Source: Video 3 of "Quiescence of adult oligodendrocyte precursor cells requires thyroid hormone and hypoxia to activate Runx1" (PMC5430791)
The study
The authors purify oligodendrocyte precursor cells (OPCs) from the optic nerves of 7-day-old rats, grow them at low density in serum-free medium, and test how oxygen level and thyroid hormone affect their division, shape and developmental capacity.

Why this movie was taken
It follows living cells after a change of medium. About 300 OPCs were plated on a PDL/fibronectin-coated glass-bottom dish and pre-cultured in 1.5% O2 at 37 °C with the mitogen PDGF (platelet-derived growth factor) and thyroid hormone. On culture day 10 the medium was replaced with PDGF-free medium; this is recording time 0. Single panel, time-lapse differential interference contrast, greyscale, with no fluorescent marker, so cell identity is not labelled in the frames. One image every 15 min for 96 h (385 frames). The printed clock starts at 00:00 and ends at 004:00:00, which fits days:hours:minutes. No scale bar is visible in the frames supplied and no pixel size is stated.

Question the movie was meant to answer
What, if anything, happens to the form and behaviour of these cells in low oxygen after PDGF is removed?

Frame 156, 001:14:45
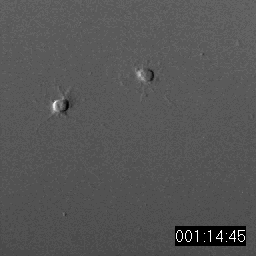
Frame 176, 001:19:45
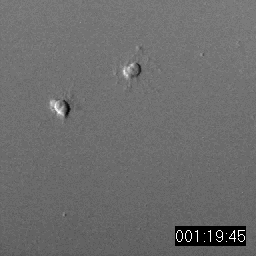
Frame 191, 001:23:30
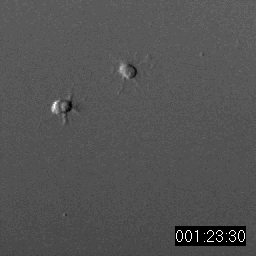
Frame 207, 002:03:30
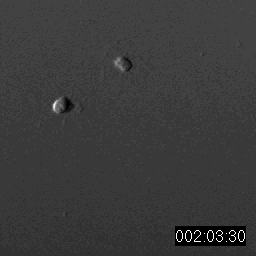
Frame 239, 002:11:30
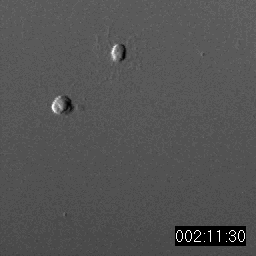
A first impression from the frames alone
A radially branched cell may keep a hidden front-rear axis, with granular cap ahead and smooth dome behind. Seen: once the long axis is lost, the processes point in all directions. Yet in most sampled frames where two domains can be told apart (about 001:06:00, 001:14:15, 001:19:45 to 002:04:00, and 002:15:00 to the end), the smooth dome lies on the side away from the neighbour and the granular mass on the other side. The body's net movement is up and toward the neighbour's side, so the cap is roughly in front. The order is still there after migration stops. Known: in many migrating cells the nucleus sits behind the centrosome and organelles. Inference: the dome is the nucleus, and internal polarity outlasts the loss of a leading process, steering movement that looks undirected from the arbor. The notes explain the dome and cap but do not connect them to travel direction. The fixed DIC shear also brightens one side and darkens the other, and could exaggerate this.

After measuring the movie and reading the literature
Off-centre smooth dome not shown to steer
In one differentiating glial cell a smooth dome (probably the nucleus) lies on the right of the body for most of three days but swings to the left for about three and a half hours, and in the one other well-moving cell tested its side does not follow the direction of travel, so these films do not show a hidden steering axis.

Not tested, because the films cannot test it: whether the dome is the nucleus, and whether the axis causes movement. There is no nuclear, centrosome or Golgi label and no rotated recording.

As the right-hand cell loses its long axis, its body shows a smooth round dome and a rougher cap. The first reader proposed that they keep a front-rear order, cap ahead, that outlasts the leading process and steers the cell.

The two parts and their sidedness are real in this cell. The shear lies along the suspected axis, so the side was scored in shuffled frames, about half of them mirrored and contrast-inverted. The dome was on the right in 45 of 45 callable frames sampled every fifth frame and in 60 of 60 callable frames between 81 and 213. The neighbouring cell shows it on the left in 14 of 17.

The order is not constant. Between frames 223 and 238 the dome is on the left: 9 of 9 callable native images and 11 of 11 mirrored ones, with right in 11 of 11 control frames in each version. It is back on the right by about 245-251 and remains there after migration stops (27 of 27).

Does the cap point where the cell goes? Over the whole run, cap and later heading agree better than shifted data (mean cosine 0.72, rank 0.01), and the forward fit is stronger than the backward one. That favours steering, as does a dome more often low than high in an upward-moving cell (13 against 4). But the statistical excess rests on one event, the reversal coinciding with the only rightward leg. Up to frame 213 a constant 'dome right' does as well (0.76 against 0.78), and during the reversal the cap is a median 69 degrees off heading. The vertical correlation is 0.01.

The other films do not repeat it. In Video 2, one cell, the dome is right in 20 of 20 callable frames while the cell moves both ways, and behind in 8 of 19; no look-ahead from 4 to 16 frames gives a mean cosine above 0.06. Video 4 gives 1 of 4, too few to decide. Constant rightness in both also leaves an optical bias possible there.

The simplest account is an off-centre nucleus whose side changes slowly in a rounding cell. The passages and figures read in the paper do not discuss it. The nearest paper opened reports soma swelling ahead of the nucleus in migrating OPCs. The observation is partly confirmed; the steering interpretation is not supported.

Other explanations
1. Hidden axis that steers: about 0.10. For: whole-run cosine 0.72, forward stronger than backward, one joint change of sign in x, dome low more often than high. Against: 1 event in 1 cell, y correlation 0.01, cap a median 69 deg off heading in the reversal, 8 of 19 in Video 2, 1 of 4 in Video 4.
2. Shear or optical bias makes the arrangement: about 0.10 for this cell, more likely for Videos 2 and 4, where the dome was right in 25 of 25 callable frames. Three of four cells carry it mainly on the dark side. Mirroring removes a reading bias but not a true optical asymmetry. Against, for this movie: the reversal, the left cell, and symmetric debris.
3. Passive lag of the nucleus during crawling: about 0.05 as the main account. For: mostly behind up to frame 213, and behind-counts in Video 4 rise to 3 of 4 when looking backward. Against: backward fit is no better than shifted data in the main cell, and the order persists for over a day with little movement.
4. Arbor sets direction: not supported; mean cosine -0.14 and -0.12.

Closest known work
Nearest opened: PMC3648797 (passages): migrating OPC somas swell in front of the nucleus before the soma jumps. Same: OPC soma divided into front and rear at the estimated nuclear position. Differs: spindle-shaped cells, ion conductance microscopy, swelling rather than side. Left as new here: only the slow, once-reversing side of the dome in one branched cell.
PMC3522601 (opened, passages): multipolar Schwann cells have slowly moving somas; polarity read from processes and myosin, not nuclear side.
PMC5845683 (opened, passages): nuclear fluctuations and migration fall during OPC differentiation; the passages read do not treat nuclear side.
PMC4231986 (abstract only): multipolar neurons move erratically, then reorient centrosome and Golgi.
PMC9179490 (abstract only): Dictyostelium centrosome mostly rearward of the nucleus, so nucleus-behind is not universal.

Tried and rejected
Texture centroid as an automatic cap marker: changed side while the dome was plainly right. First trackers for Videos 2 and 4 drifted to the bright edge and were replaced. A syntax error stopped; rerun as a check. My first report gave 68 callable frames and 59 of 59 right; the recount is 69 and 60 of 60. Limits: one scorer who had already seen native frames; 8 sectors; strongly dependent frames; 12 of 32 images uncallable in the reversal test.

